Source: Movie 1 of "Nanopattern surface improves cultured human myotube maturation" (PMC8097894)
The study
The authors grow human primary myoblasts, isolated from semitendinous muscle surgical waste of patients without known muscle disease, on a Matrigel-coated surface with ridges and grooves (800 nm wide, 600 nm deep), differentiate them into multinucleated myotubes, and follow their structure and function over 10-12 days. A TGFβ receptor I inhibitor is present for the first 3-4 days of differentiation; at 4 days a thick second layer of Matrigel is added on top to limit detachment.

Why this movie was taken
It documents the living culture on the nanopattern surface at 6 days of differentiation. It is a single panel that looks like greyscale transmitted light; no fluorescent marker is mentioned for it. No electrical or acetylcholine stimulation is mentioned. The microscope, objective, frame interval and scale are not stated, and the first and last frames show no clock or scale bar.

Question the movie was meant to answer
What, if anything, do 6-day-old myotubes on this surface do when left unstimulated, and where in the field?

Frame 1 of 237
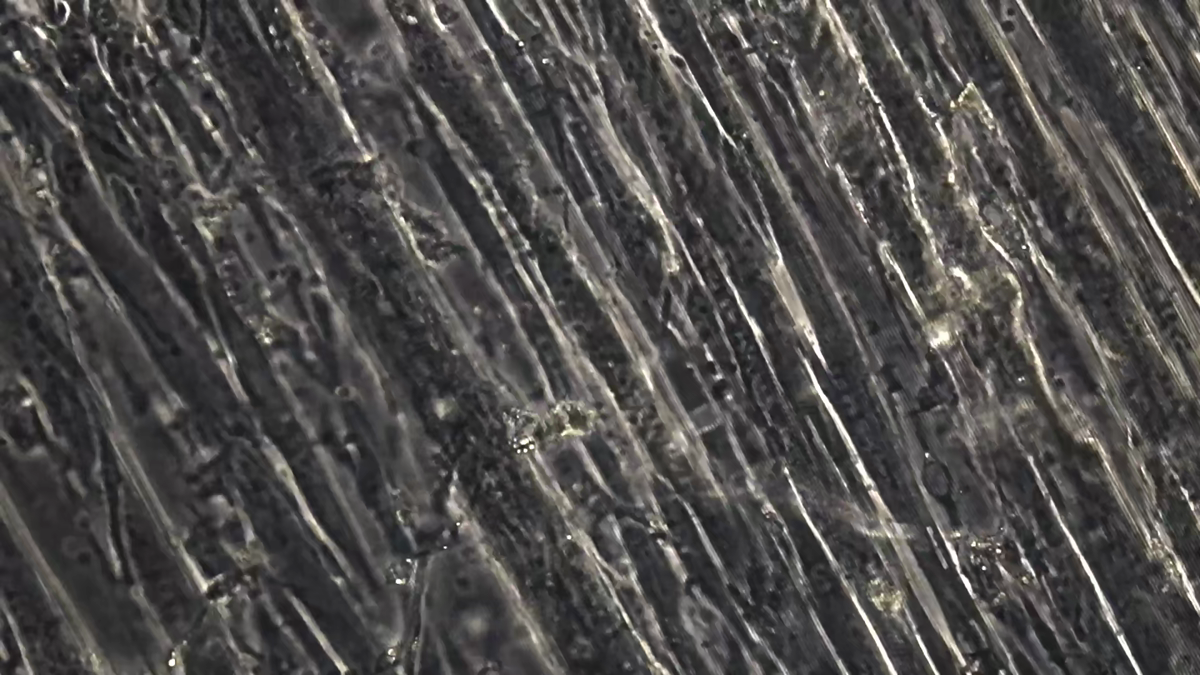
Human myoblasts have fused here into long multinucleated myotubes, and the grooved surface has set their direction: nearly all run parallel across the field, packed side by side, with bright edges where their thick bodies refract light. The grooves probably act by guiding adhesions and actin before and during fusion. Faint parallel lines along the same axis between cells could be the ridges themselves, though fine sampling patterns could look similar. Rounded, granular clumps and a few thin, crooked cells crossing the array are probably debris, dying cells or unfused mononucleated cells.

In mature muscle, depolarisation of the membrane opens calcium release from the sarcoplasmic reticulum, and calcium lets myosin pull on actin in sarcomeres. Cultured myotubes can do this without a nerve if their channels, calcium stores and sarcomeres are assembled well enough, so spontaneous twitching would be a functional sign of maturation. The Matrigel overlay added two days earlier should help contracting tubes stay attached.

The movie asks whether these unstimulated day 6 tubes shorten, and whether they do so singly or together. At this moment the tubes are extended and mostly straight, anchored in dense culture. I cannot resolve cross-striations, and one still frame cannot tell rest from contraction.

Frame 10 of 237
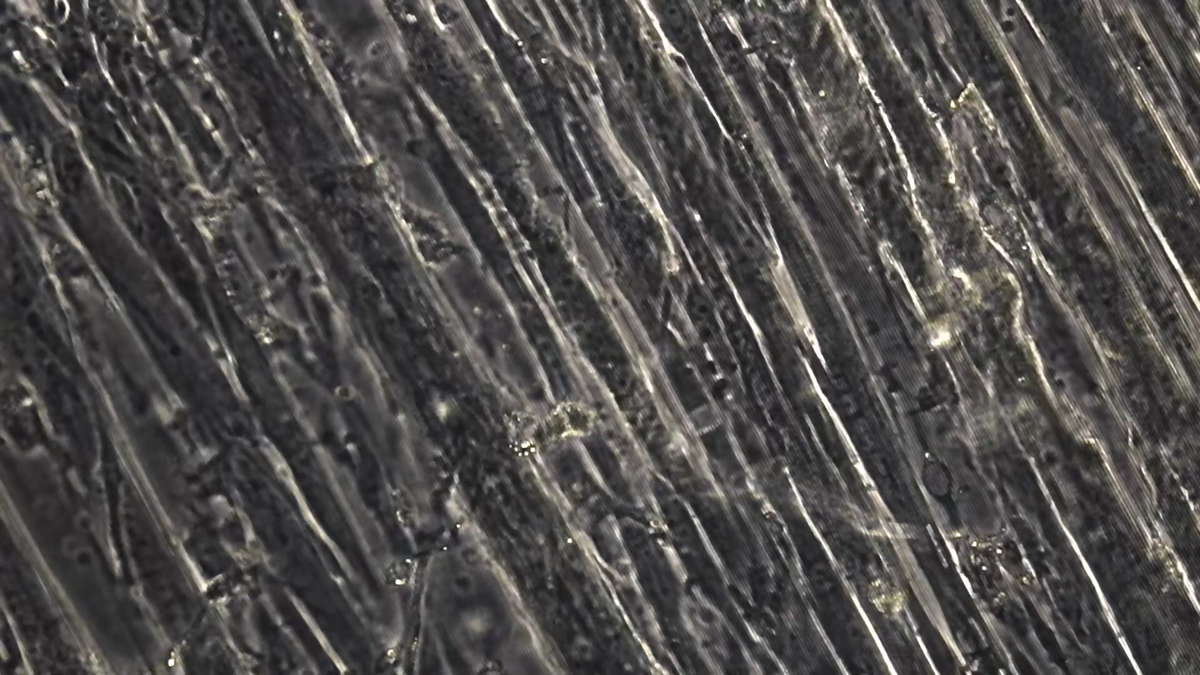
The myotubes rest for most of this interval and then begin to contract together at its end. Until about frame 7 they hold their length and position. Between frames 8 and 10 the broad granular tube, the one crossed by a dark band, slides along its own axis, while thin tubes between it and the spindle-shaped tube slide along theirs in the opposite direction. A tube beyond the oval body and others along the outer edge of the array start within about a frame of them.

Neighbours moving in opposite directions at the same moment cannot be a shift of the dish or of focus. They fit tubes shortening toward anchorages at different ends, most of them outside the field. The crooked tube moves only slightly and the bright clump hardly at all, probably tugged by their neighbours.

So fast an onset suggests that the tubes crossed a threshold, released calcium from the sarcoplasmic reticulum and engaged myosin, although nothing here reports calcium or voltage. No stimulus is mentioned, so this is probably spontaneous activity. The tubes are still shortening at frame 10, and relaxation has not been seen.

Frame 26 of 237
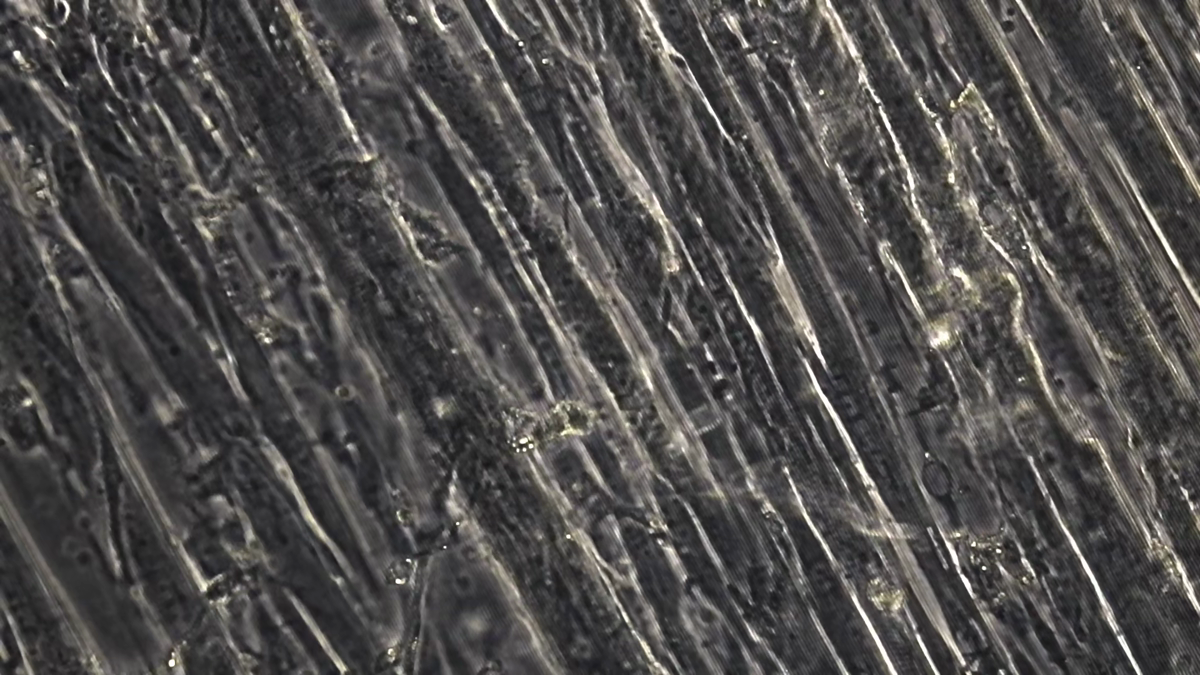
The myotubes complete a contraction and relax almost fully. Shortening peaks at about frames 13 to 17, and about a third of the field is then visibly displaced along the fibre axis. The broad granular tube has moved furthest, about one and a half times the spacing of the fine lines in the gaps, or roughly 2 µm if those are ridges repeating every 1.6 µm. The thin tubes in the middle have moved almost as far the other way.

Relaxation is slower than the onset and differs between tubes. The broad granular tube is halfway back by frames 15 to 18 and then swings past its resting place, while the thin tubes and those beyond the oval body are halfway back only around frame 22. One explanation is that parts of the same long tube, or tubes attached to it, stay contracted longer and pull it backwards; elastic recoil of the matrix would also contribute.

Calcium is probably returning to the sarcoplasmic reticulum as myosin releases actin. By frame 26 most tubes are close to their starting positions, so the adhesions and overlay held.

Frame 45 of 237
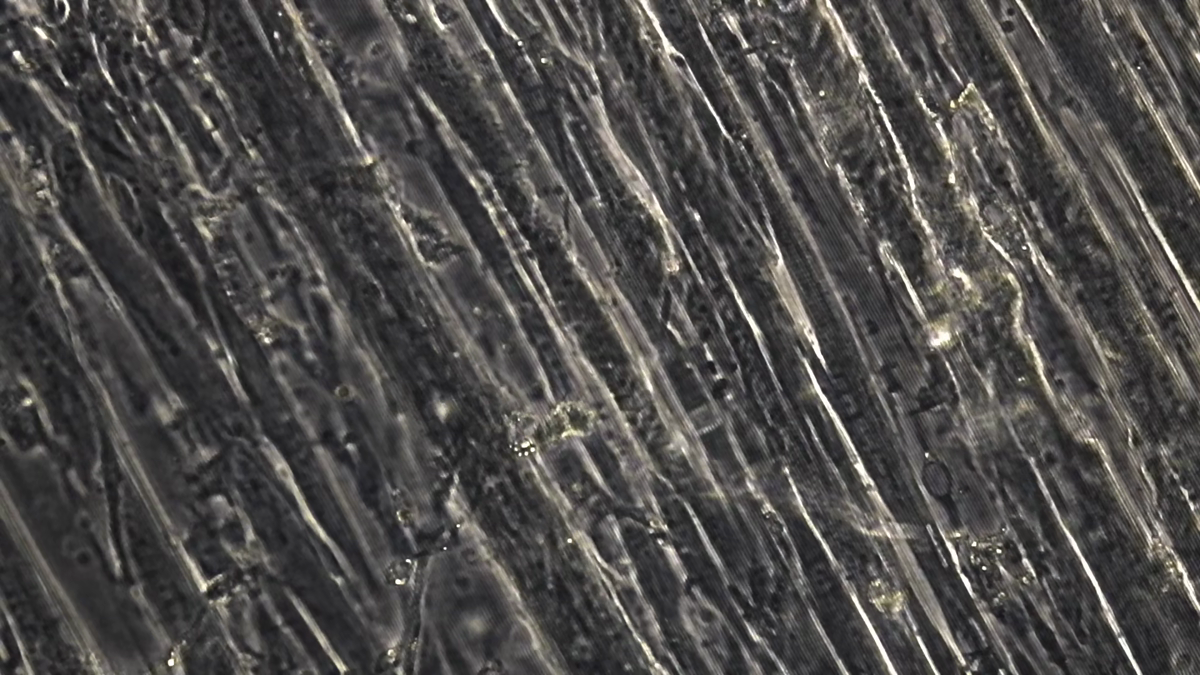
The myotubes rest through most of this interval and then contract together a second time. They finish settling from the first contraction, hold still until about frame 42, and within three frames the same pattern returns: the broad granular tube slides along its axis one way, the thin tubes in the middle slide the other way, and a tube beyond the oval body and several along the outer edge move with them. The onset comes about 35 frames after the first.

Repetition of the same directions in the same tubes shows that each tube keeps its anchorage and its place in the pattern. It also shows a refractory or refilling period, during which the membrane probably repolarises and the sarcoplasmic reticulum reloads with calcium.

The tubes start within about a frame of one another, so separate pacemakers that happen to agree are unlikely. Electrical coupling, or fusion of neighbouring tubes into one branched syncytium, would spread excitation that fast. The crooked tube and bright clump shift only slightly and could be dragged. At frame 45 shortening is still in progress.

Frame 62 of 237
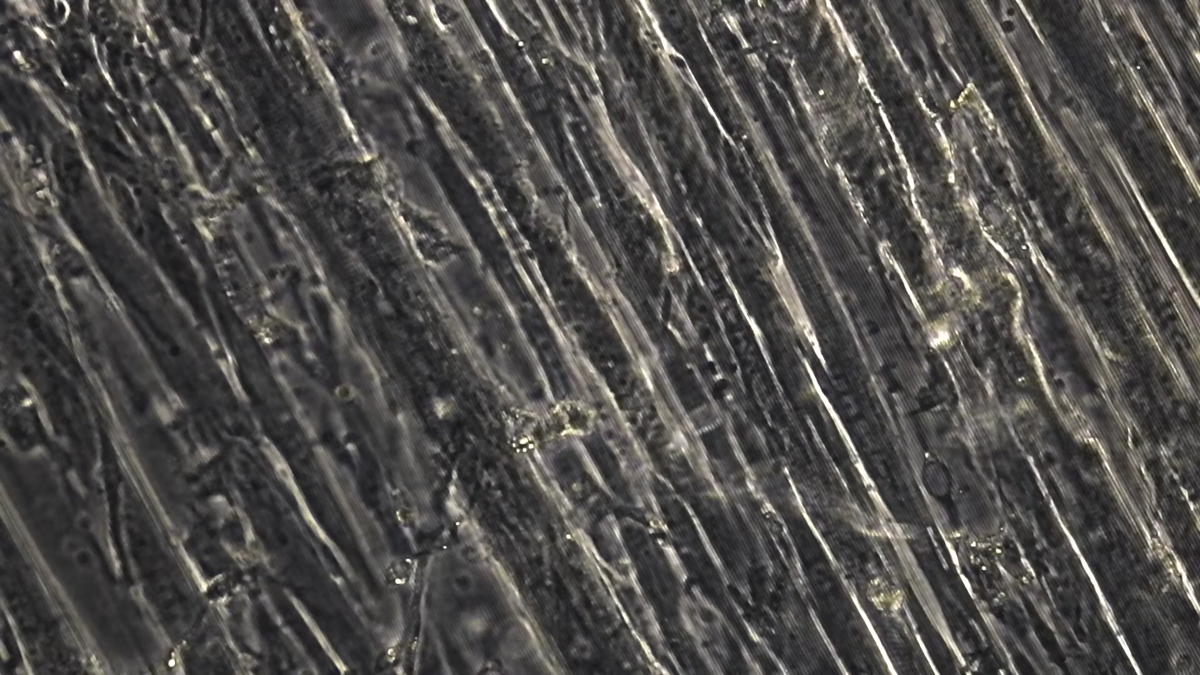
The myotubes reach the peak of their second contraction and then relax. Shortening is greatest at about frames 47 to 53. The broad granular tube starts back first, is halfway by frames 50 to 54 and overshoots its resting place, while the thin tubes in the middle and the tube beyond the oval body hold their shortened positions longer and are halfway back near frame 57. By frame 62 nearly all are within a small fraction of their resting positions.

The time course is that of a muscle twitch at low resolution: a steep rise set by calcium release and cross-bridge formation, and a slower fall set by calcium reuptake, cross-bridge detachment and elastic recoil. The early reversal of the broad tube probably does not mean that it re-extends actively; contracted regions out of view or attached neighbours may be pulling it back.

The spindle-shaped tube moves little along its axis, but the tube just beside it slides with the thin group and comes back. Tubes that barely move may be silent, or may be contracting nearly isometrically between firm anchors.

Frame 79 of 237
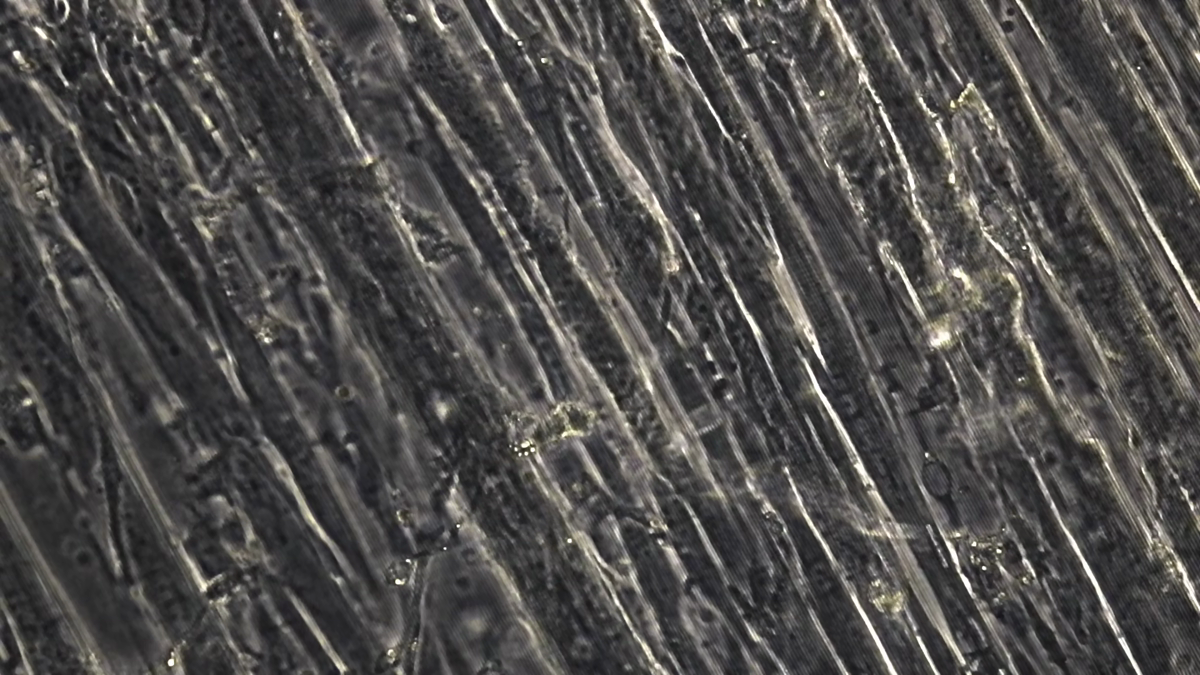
The myotubes contract together for a third time. They rest until about frame 76, then in two to three frames the broad granular tube slides along its axis and the dark band crossing it is carried along and changes outline. The thin tubes in the middle slide the opposite way at the same time, and the tube beyond the oval body and several along the outer edge join in. The activity is therefore spread across the array and not confined to the tube with the dark band. The crooked tube, the spindle-shaped tube and the bright clump move much less, probably by passive tugging.

Onset comes about 34 frames after the second, so the culture is now behaving as a rhythmic unit. In some aneural rat myotube cultures, action potentials are nearly synchronous across electrodes, which was attributed to electrical connection through incomplete fusion (PMC5095645). Here TGFβ receptor inhibition could favour such links, because it enhances fusion and branching between myotubes in mouse and human (PMC7854756). Coupling itself is not shown by this movie. Relaxation has not yet been seen.

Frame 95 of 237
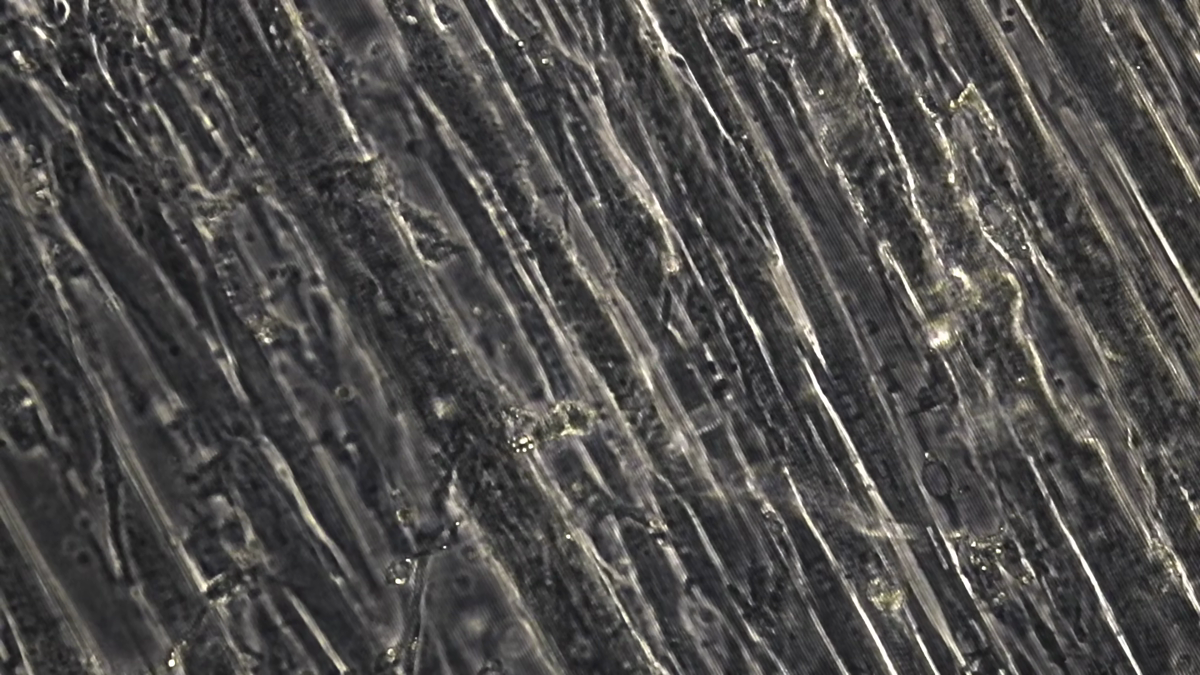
The myotubes finish their third contraction and return nearly to rest. Shortening peaks between about frames 81 and 87. The broad granular tube again reverses first and passes slightly beyond its resting place, while the thin tubes, the outer tubes and the tube beyond the oval body relax later, halfway by about frames 91 or 92. By frame 95 most displacement is gone, although a few tubes are still settling.

The repeated order of relaxation suggests that it is a stable property of the network: tubes probably differ in calcium reuptake, sarcomere content, anchorage or the load from their neighbours. The near-simultaneous start and staggered ending fit a common trigger followed by each tube's own mechanics.

Calcium was probably pumped back into the sarcoplasmic reticulum, myosin let go, and the stretched adhesions and matrix drew the tubes back to length. Recovery close to the earlier shape argues against detachment or lasting retraction.

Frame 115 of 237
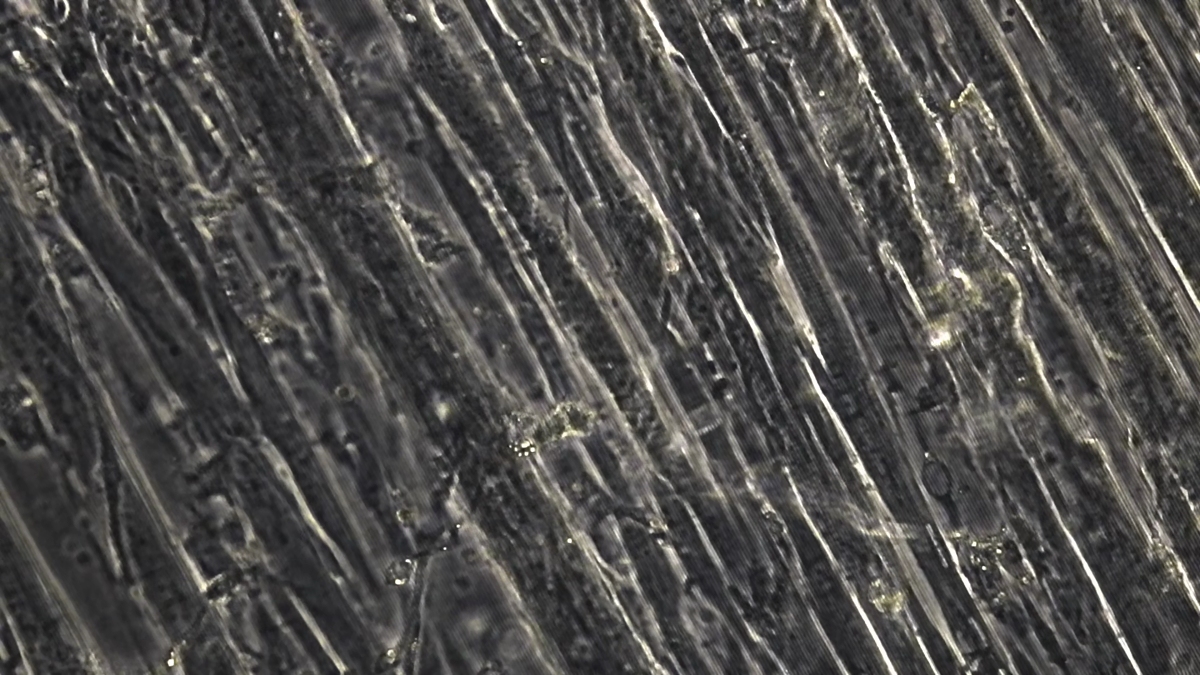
The myotubes contract together for a fourth time, which makes rhythmic, unstimulated contraction the clear reading. They lie still until about frame 111, then within three frames the same set moves: the broad granular tube with its dark band slides one way, the thin tubes in the middle slide the other way, and the tube beyond the oval body and several outer tubes follow their usual directions. At frame 115 they are close to peak shortening.

The resting positions just before this contraction match those before the second one almost exactly, so three rounds of pulling have not loosened the tubes or crept them along the surface. The onset comes 35 frames after the third; intervals so far have been 34 to 35 frames.

Slow depolarisation of one pacemaking tube, passed to coupled neighbours, or periodic store release in a fused network could set this rhythm; the movie cannot say which. Mechanical pulling alone is less likely to explain neighbours that shorten in opposite directions. The relaxation of this contraction has not yet been seen.

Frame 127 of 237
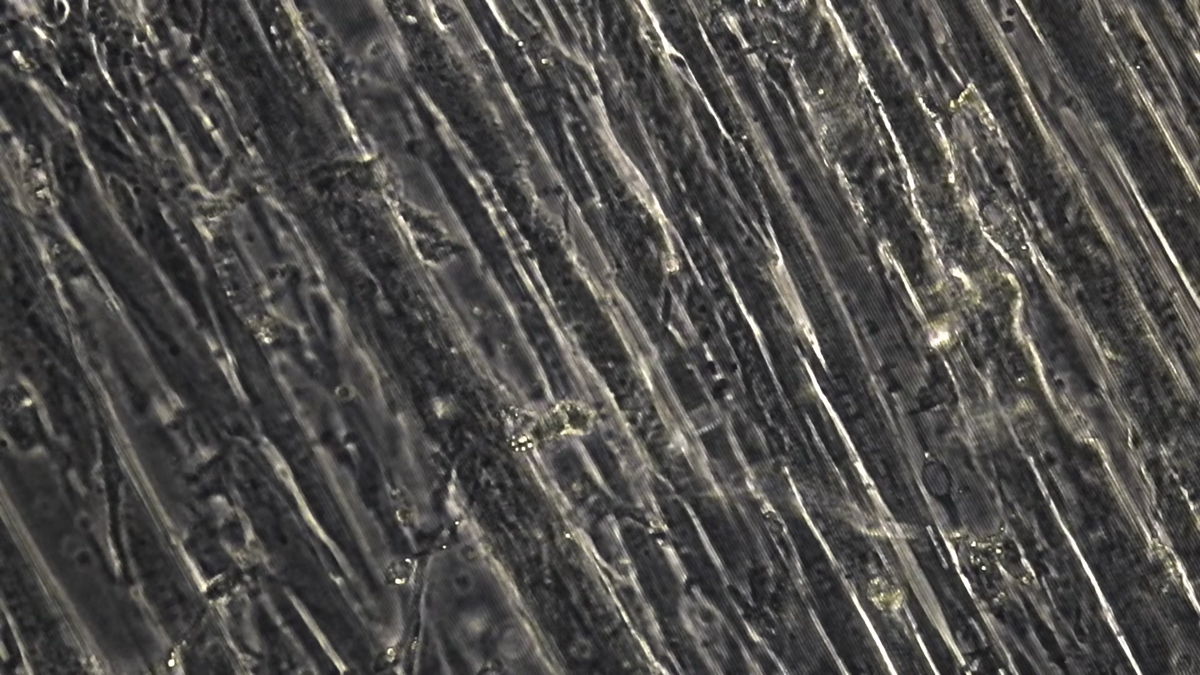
The myotubes pass the peak of their fourth contraction and are partway through relaxing. The broad granular tube reaches full displacement by about frame 117, is halfway back by frames 120 to 123, and at frame 127 its lower half lies beyond its resting place on the other side. The thin tubes in the middle, the outer tubes and the tube beyond the oval body are slower: at frame 127 they are about halfway back or a little further.

This difference means that relaxation is not a single elastic recoil of the whole sheet. Some tubes probably stop pulling earlier, and those still shortened then drag the attached broad tube past its rest position. Faster calcium reuptake or a different load on the broad tube could explain its early release.

Calcium is probably being cleared into the sarcoplasmic reticulum across the network, since every moving tube is heading back. The oval body and bright clump move less than the active tubes and probably follow the surrounding matrix.

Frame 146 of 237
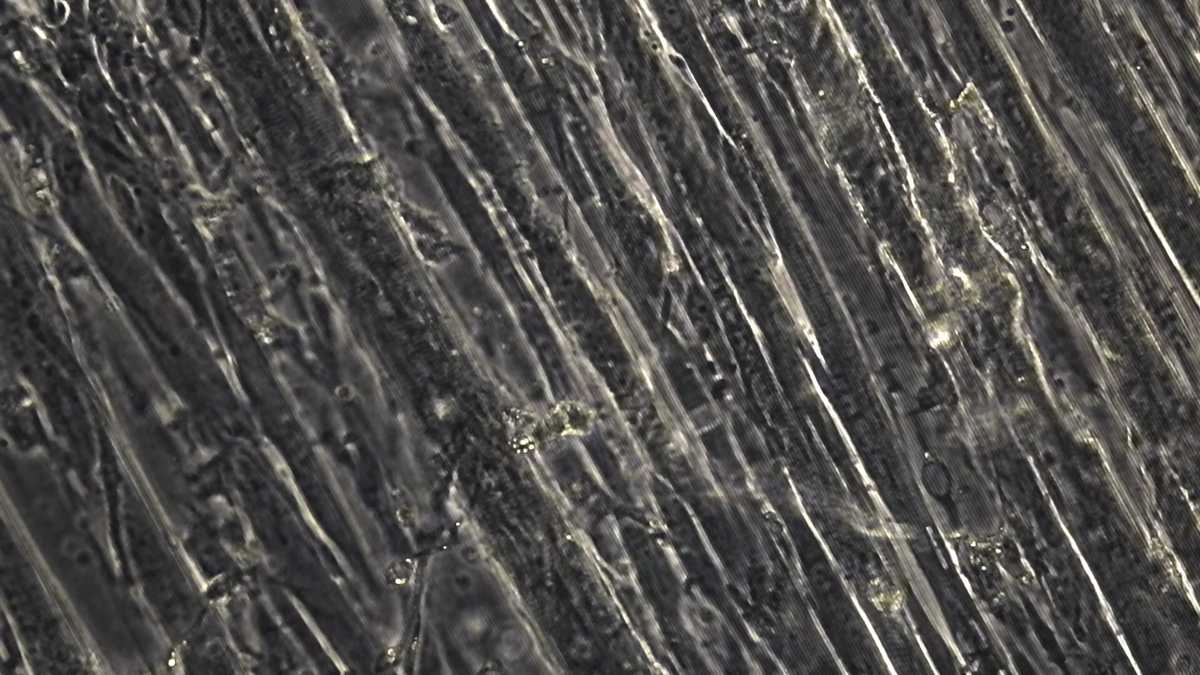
The myotubes complete relaxation and then rest together. The last displacement fades over the first part of the interval, and by frame 146 the broad granular tube, the thin tubes in the middle and the outer tubes all lie within a small fraction of their earlier resting positions. Contraction therefore costs the culture no visible attachment.

At rest, fine cross-bands can be made out in parts of the broad granular tube and in the tube beside the spindle-shaped one. Their spacing is about one and a half times that of the fine lines in the gaps, or roughly 2.5 µm if those lines are ridges repeating every 1.6 µm. That is a plausible sarcomere length, so these are probably striations from aligned myofibrils; staining for α-actinin would confirm it.

During the pause the tubes are probably keeping cytosolic calcium low, refilling the sarcoplasmic reticulum and repolarising. If the interval of 34 to 35 frames holds, the next contraction is due almost at once.

